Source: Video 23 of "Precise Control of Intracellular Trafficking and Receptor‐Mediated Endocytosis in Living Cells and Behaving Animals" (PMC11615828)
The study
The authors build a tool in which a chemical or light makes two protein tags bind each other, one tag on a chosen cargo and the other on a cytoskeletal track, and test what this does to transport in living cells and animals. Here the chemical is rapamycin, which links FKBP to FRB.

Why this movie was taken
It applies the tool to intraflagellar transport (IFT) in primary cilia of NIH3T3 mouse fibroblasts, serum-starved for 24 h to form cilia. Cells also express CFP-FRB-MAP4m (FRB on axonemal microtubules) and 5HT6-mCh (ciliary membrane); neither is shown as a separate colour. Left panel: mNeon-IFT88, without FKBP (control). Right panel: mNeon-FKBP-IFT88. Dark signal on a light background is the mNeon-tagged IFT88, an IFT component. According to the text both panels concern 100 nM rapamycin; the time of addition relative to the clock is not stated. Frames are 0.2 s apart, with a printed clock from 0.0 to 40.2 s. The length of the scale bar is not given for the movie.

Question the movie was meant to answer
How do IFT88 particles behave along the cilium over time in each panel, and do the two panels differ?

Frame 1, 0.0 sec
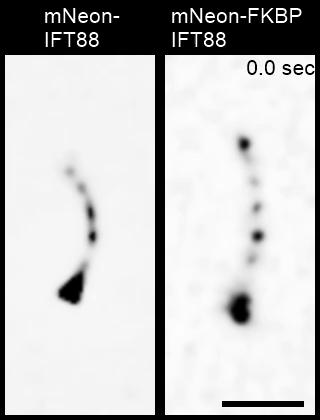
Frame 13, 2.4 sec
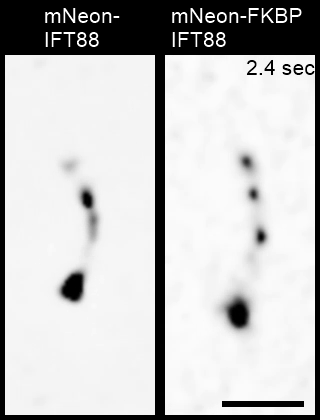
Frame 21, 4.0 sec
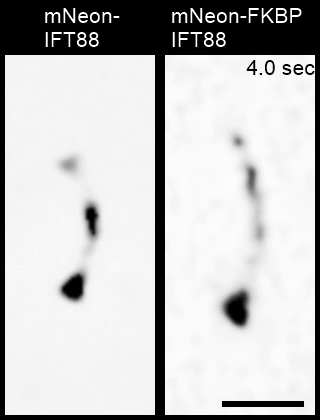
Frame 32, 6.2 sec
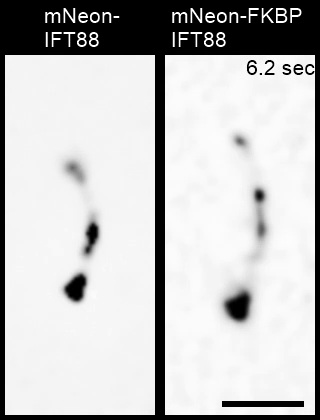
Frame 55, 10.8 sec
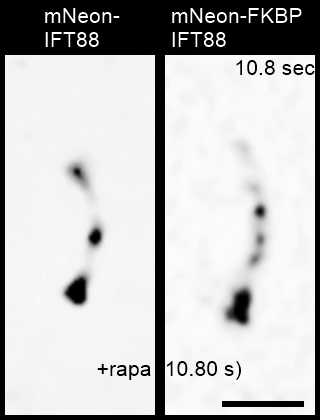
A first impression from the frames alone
IFT88 in both cilia repeatedly parks at about the same absolute distance from the base, before and after rapamycin. Seen, with distances read by eye from the contact sheets: the control has a strong punctum about 0.6-0.7 scale bar above the centre of the basal pool at 0.0, 8.0, 10.8, 19.8, 26.4, 31.0 and 40.2 s. The FKBP cilium has a punctum at about 0.6 scale bar at 0.0, 10.2-14.0, 18.2-25.0 s and in its single held punctum to the end. The FKBP cilium is clearly longer, so the match is in absolute distance and not in fraction of length, assuming both panels share the one scale bar. Established: in mammalian primary cilia the nine-fold doublet arrangement becomes disordered and tubules end along the axoneme, and some cilia have a distinct proximal compartment. Inference: a structural or compartment boundary could act as a traffic checkpoint, and FKBP-FRB tethering may freeze trains mainly where they already dwell. A clump made only by tethering would not be expected in the control or before the drug.

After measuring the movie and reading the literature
Parked transport particles, but no shared stopping place shown
Transport particles pause for seconds partway up both filmed cilia, but before the drug the second cilium pauses mainly at a different distance and a third published cilium pauses elsewhere again, so a fixed stopping place is not shown.

What cannot be tested comes first: a checkpoint claim needs many cilia, one trusted scale and axoneme or compartment markers. Here there are two filmed cilia, one printed kymograph and inconsistent scale bars.

The first reader proposed that IFT88 parks at the same absolute distance from the base in both cilia, before and after rapamycin. I straightened each cilium, removed base drift and made base-referenced kymographs.

Parking is real in 2 of 2 movie cilia. The control has a punctum at 3.4-3.9 um at all seven listed times, and the site is reoccupied after displacement at about 13-17 s. The FKBP cilium holds a punctum at 3.2-3.5 um to the end. Because the control also parks, tethering is not required for parking.

The 'before and after' part fails in the FKBP cilium. Its main dwell before the drug is about 5.1 um; the 2.9-3.7 um window holds the brightest spot in 9% of frames, against 90% after 22 s. The final clump forms as 5.2 um material joins the 3.3 um band. In the DMSO cilium the main dwells are at about 4.4-5.0 um (by eye). No single fraction of length fits either. With several bands per cilium, chance alone matches one within 0.3 um in 21-28% of draws.

Some measurements favour the reader. A weak pre-drug FKBP peak near 3.3 um is present in 50-80% of frames, and the DMSO cilium has a faint early band near 3.1 um. A weak proximal preference is therefore not excluded.

The shared scale is uncertain. Right-panel background grain is taller than wide, left-panel grain is not, implying a vertical stretch of 1.1x by gradients to about 1.3x by spectrum and autocorrelation. Punctum widths argue against a uniform zoom. At 1.3x the held punctum falls at about 2.6 um, as on the published axis; at 1.1x it stays near the control's. Fig 4b images show the two cilia similar in length, unlike the movie. The stretch is suggestive, not shown.

A bend or focus contribution is possible: the outermost bend lies near the control dwell and the pre-drug FKBP dwell, though not the post-drug punctum.

Stationary IFT88 in mammalian primary cilia is already in print, as are stalling and mid-cilium reversal, and the source kymographs show parked lines without comment. The finding is ordinary pausing with an unproven positional match. Distances and speeds should not be taken from this movie until its calibration is settled.

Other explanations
1. Structural or compartment checkpoint at fixed distance. For: the three points listed under AGAINST. Against: main pre-drug FKBP dwell 5.1 um, main DMSO dwell 4.4-5.0 um, scale uncertain. Needs marker co-imaging and many cilia; cannot be run here. About 7%.
2. Fixed fraction of length. Control about 0.43, FKBP 0.31 and 0.48, DMSO 0.51-0.58: no single fraction. About 3%.
3. Bend or focus effect. For: outermost bend lies 3.5-3.9 um up the control and 4.7-4.9 um up the FKBP cilium early and late (vertical distance), near the control dwell and the pre-drug FKBP dwell. Against: 6.3 um at 12-22 s in the FKBP cilium, the post-drug punctum at 3.3 um is below the bend, and trains visibly slow and merge. About 12%.
4. Pure chance among bands: three random bands over 2-10 um match within 0.3 um in 21% of draws, two over 2-6 um in 28%. Not excluded; part of the favoured account.
5. Tethering alone: excluded for the control and pre-drug spots. It can explain the post-drug FKBP permanence, the source paper's claim. About 3% as the full account.

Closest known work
Nearest, PMC5451262 (opened): in primary cilia of IMCD cells IFT88-YFP moves in trains and is 'also present in stationary aggregates'. Same protein and cilium type; position not analysed in the passages read.
PMC4284812 (opened): IFT particles in mouse olfactory cilia stall, restart, reverse mid-cilium, fuse and split; doublet-singlet transition at 2.34 um. Same behaviour, different cell; the passages do not tie stalls to the transition.
PMC3679542 (opened): Chlamydomonas trains pause through surface adhesion.
PMC4171540 (opened): IMCD-3 IFT velocities; pauses not treated in the passages read.
PMC11770126 (abstract only): loss of tubulin detyrosination gives frequent stoppages.
PMC4263411 (abstract only): inversin compartment and microtubule zones.
Left as new: only a fixed-distance dwell site, which this evidence does not support.

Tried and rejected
Repeated frames: none found. Base drift: FKBP base moves up about 27 px, removed. Uniform zoom difference: not supported, punctum widths 4.16 and 4.11 px. Vertical stretch: autocorrelation, spectrum and gradient tests agree in direction but give 1.1 to 1.3x. Absolute grain size also rises with noise within the control panel, so comparing size between panels was dropped and only anisotropy kept. A check background tiles were contaminated by the cilium and redone. Video 24: unusable. Ten searches found no fixed-distance IFT dwell site in mammalian cilia; titles and abstracts only.

